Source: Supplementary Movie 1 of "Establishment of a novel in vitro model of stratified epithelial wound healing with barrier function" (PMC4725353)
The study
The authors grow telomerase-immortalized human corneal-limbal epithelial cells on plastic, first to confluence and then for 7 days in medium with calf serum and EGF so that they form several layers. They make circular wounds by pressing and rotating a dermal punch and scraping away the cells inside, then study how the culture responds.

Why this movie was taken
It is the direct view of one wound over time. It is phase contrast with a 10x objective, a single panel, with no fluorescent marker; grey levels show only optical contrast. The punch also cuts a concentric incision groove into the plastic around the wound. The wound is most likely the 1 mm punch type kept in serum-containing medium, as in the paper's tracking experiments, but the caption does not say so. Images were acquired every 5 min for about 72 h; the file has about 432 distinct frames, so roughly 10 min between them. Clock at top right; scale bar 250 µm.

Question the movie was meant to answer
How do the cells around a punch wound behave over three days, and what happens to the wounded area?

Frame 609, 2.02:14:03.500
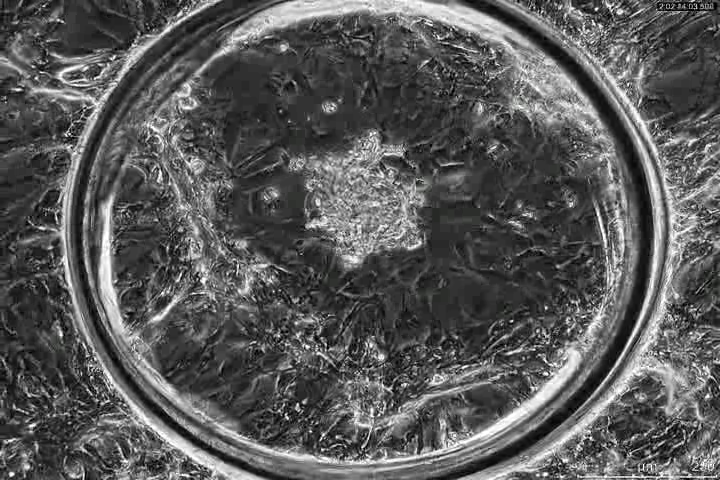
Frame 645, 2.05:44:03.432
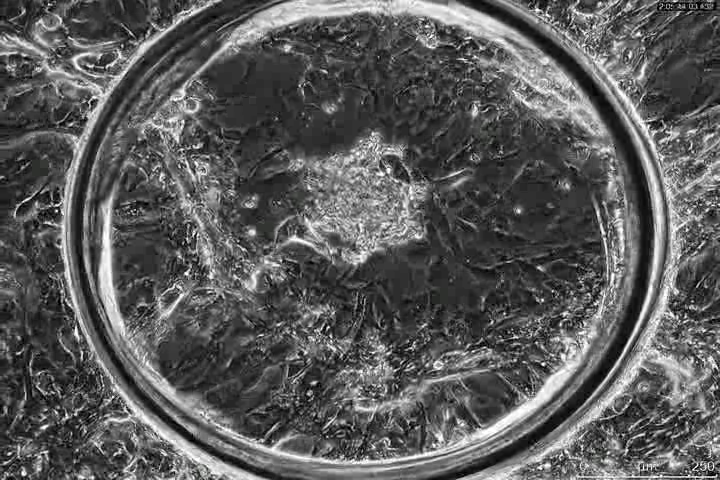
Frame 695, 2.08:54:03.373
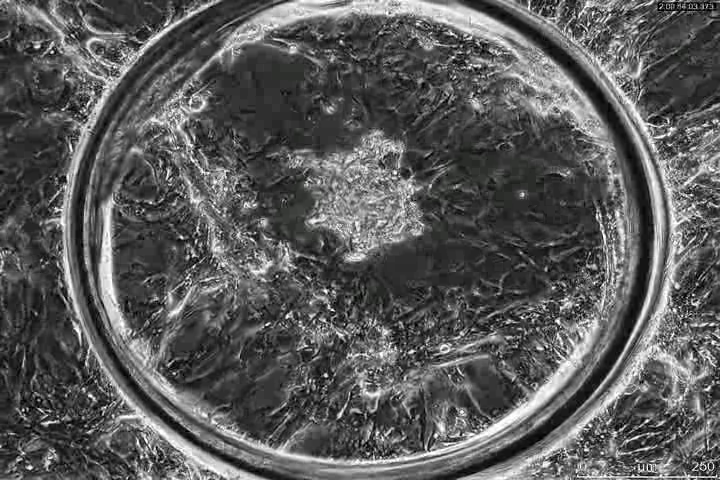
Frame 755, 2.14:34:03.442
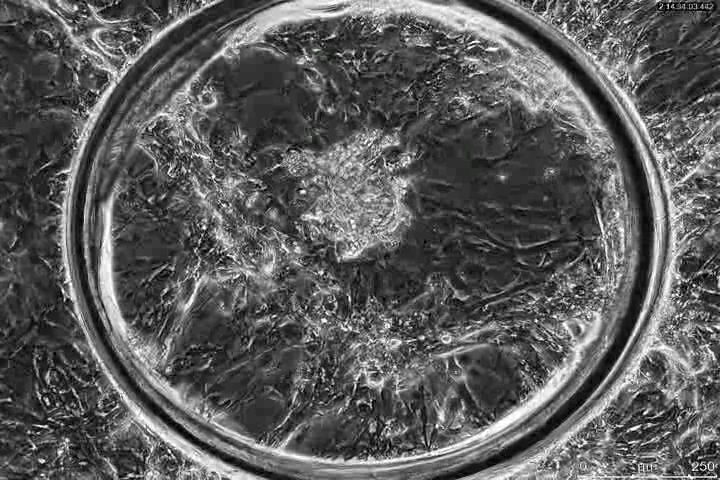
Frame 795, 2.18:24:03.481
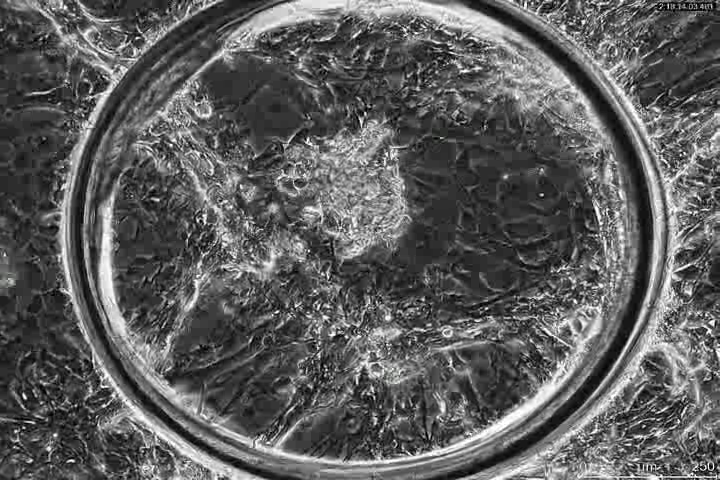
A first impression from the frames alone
Ground that already carried cell texture turns smooth for many hours, gains tense concave borders, then fills again. Seen: texture crosses this zone by about frame 592, fades from about frame 612, is lowest near 695, is bounded by concave arcs with points near 780-797, and shrinks to a small patch by 861. Inference: a thicker layer may have drawn back over a very thin one, or the sheet may have reopened after closing. Either means coverage is reversible late in healing, so a single end-point area would miss it. The zone never looks quite as blank as the original floor, which leans toward thin cells.

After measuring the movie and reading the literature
Healed-looking patch smooths out, then fills again
In one healing cell-culture wound, one patch that cells had just crossed went optically almost as blank as empty plastic for hours before thick cell texture filled it, and the movie cannot tell whether very thin cells stayed there or the wound briefly reopened.

What cannot be tested comes first. Whether cells remained on the plastic needs labelled membranes or uncompressed images, and there is no second movie. This is one patch in one movie.

The patch at the upper left was bare until about frame 480. Thin lamellae entered from the left and top and met there. By frame 577 little smooth ground was left: 488 px. It grew to 4408 px at 685 and was gone by 853. The first reader's sequence is real, although the texture minimum is near 661, not 695. It is also rare in depth: of 66 windows that began bare and became covered, 1 returned to near-floor texture, and it is this one. Milder losses are common.

It is not a camera effect. Stage jumps fall at 263 and 797. Groove texture was steady, and other zones rose or stayed flat, though two thin zones, on the right and beside the remnant, also fell. Compression exaggerates the blankness.

The right border moved. Averaged, it went out about 85 um in about 7 h and came back over about 14 h. Row by row, 7 of 11 rows moved out and 4 of 11 also returned by the same margin. A refractile cell group at the meeting seam moved with it. A speck on the plastic, hidden during coverage, showed again (0.33 to 0.61; controls at most 0.29); a second did not.

Did thin cells stay? My first measurement said yes: pooled texture was above floor (2.89 against 1.00). The control weakens that. At frame 661 the core reached 1.45, like ground that is still bare near a front, while covered windows almost never fall below 3.8. In favour of thin cells, the left front kept travelling rightwards without visible withdrawal, lines like cell borders move in the patch, and later texture stayed at 4-5. Grey level cannot decide. I put thin cells at about 50% and at least partial reopening at about 40%. 'Tense' borders are read from shape; neither tension nor cause was measured.

The paper reports unified sliding, with area at 0, 24, 48 and 72 h, and does not report this. Local retraction of keratinocyte wound edges (PMC8577841) and holes in multilayer sheets (PMC10008632) are known. What is left is one further instance and a modest caution: in this wound, coverage judged by phase texture went backwards locally between daily time points.

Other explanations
1. True reopening, in whole or part, to bare plastic (about 40%). For: floor-like minimum at 661, speck visible again, border retreat, concave borders; a line moving in from the left at 617-660 could be a new edge re-entering. Against: left front never seen to withdraw; SD 4-5 and lines within the patch from about 697.

2. Coverage was never complete before frame 592 and a seam shifted across a remaining gap (about 8%). For: codec-flat squares remain at 593-611. Against: smooth component almost gone at 565-577; core SD 10.3 at 589.

3. Focus, drift or compression alone (about 2%). Against: other zones rose (mid-left 20.7 to 27.5, top 17.8 to 23.4) or stayed flat (left, bottom) over about 613-697, and the groove is steady. Not every neighbour rose: right fell 16.6 to 11.6 and the gap beside the remnant 13.4 to 9.8 after 589. Compression certainly exaggerates the smoothness.

4. Maturing into a stratified island as in Fig. 5a: pale fields at lower left and bottom keep SD 12.8-18.1, so not favoured.

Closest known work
PMC8577841 (opened, passages; nearest): keratinocyte scratch edges show sustained local retraction where PIEZO1 is enriched; an activator enlarges some scratches. Same: local edge position is reversible. Differs: free edge of a mouse keratinocyte monolayer. What is left as new is only that, in one stratified human corneal culture, ground already crossed lost its texture for hours and refilled.

PMC10008632 (opened, passages): contractility opens holes in multilayer smooth-muscle sheets; early holes may still carry strained cells. Differs: no wound, holes lead to clusters.

PMC13469578 (opened, passages): model of spontaneous MDCK holes that close or persist, citing holes on soft but not stiff gels. Differs: rigid plastic here.

PMC7283219 (opened, passages): cultivated corneal sheets, one of four rising then falling in thickness over days. Differs: no wound, no local patch.

PMC4309897, PMC4510701 (not opened; abstract openings only): gap closure by actin cables and gap geometry.

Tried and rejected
Grey level as a test for bare plastic: 48 both before coverage and when smooth, and equal on both sides of the crossing line. Specks as a test for thin cover: of two fixed specks in the patch one returned, one did not; another in the thin right zone was lost under comparable low texture. Pooled texture as proof of residual cells: withdrawn after the all-window control. Texture-drop map: drops of half are common, so only the depth is unusual. Stage jump at 797 as cause: too late.

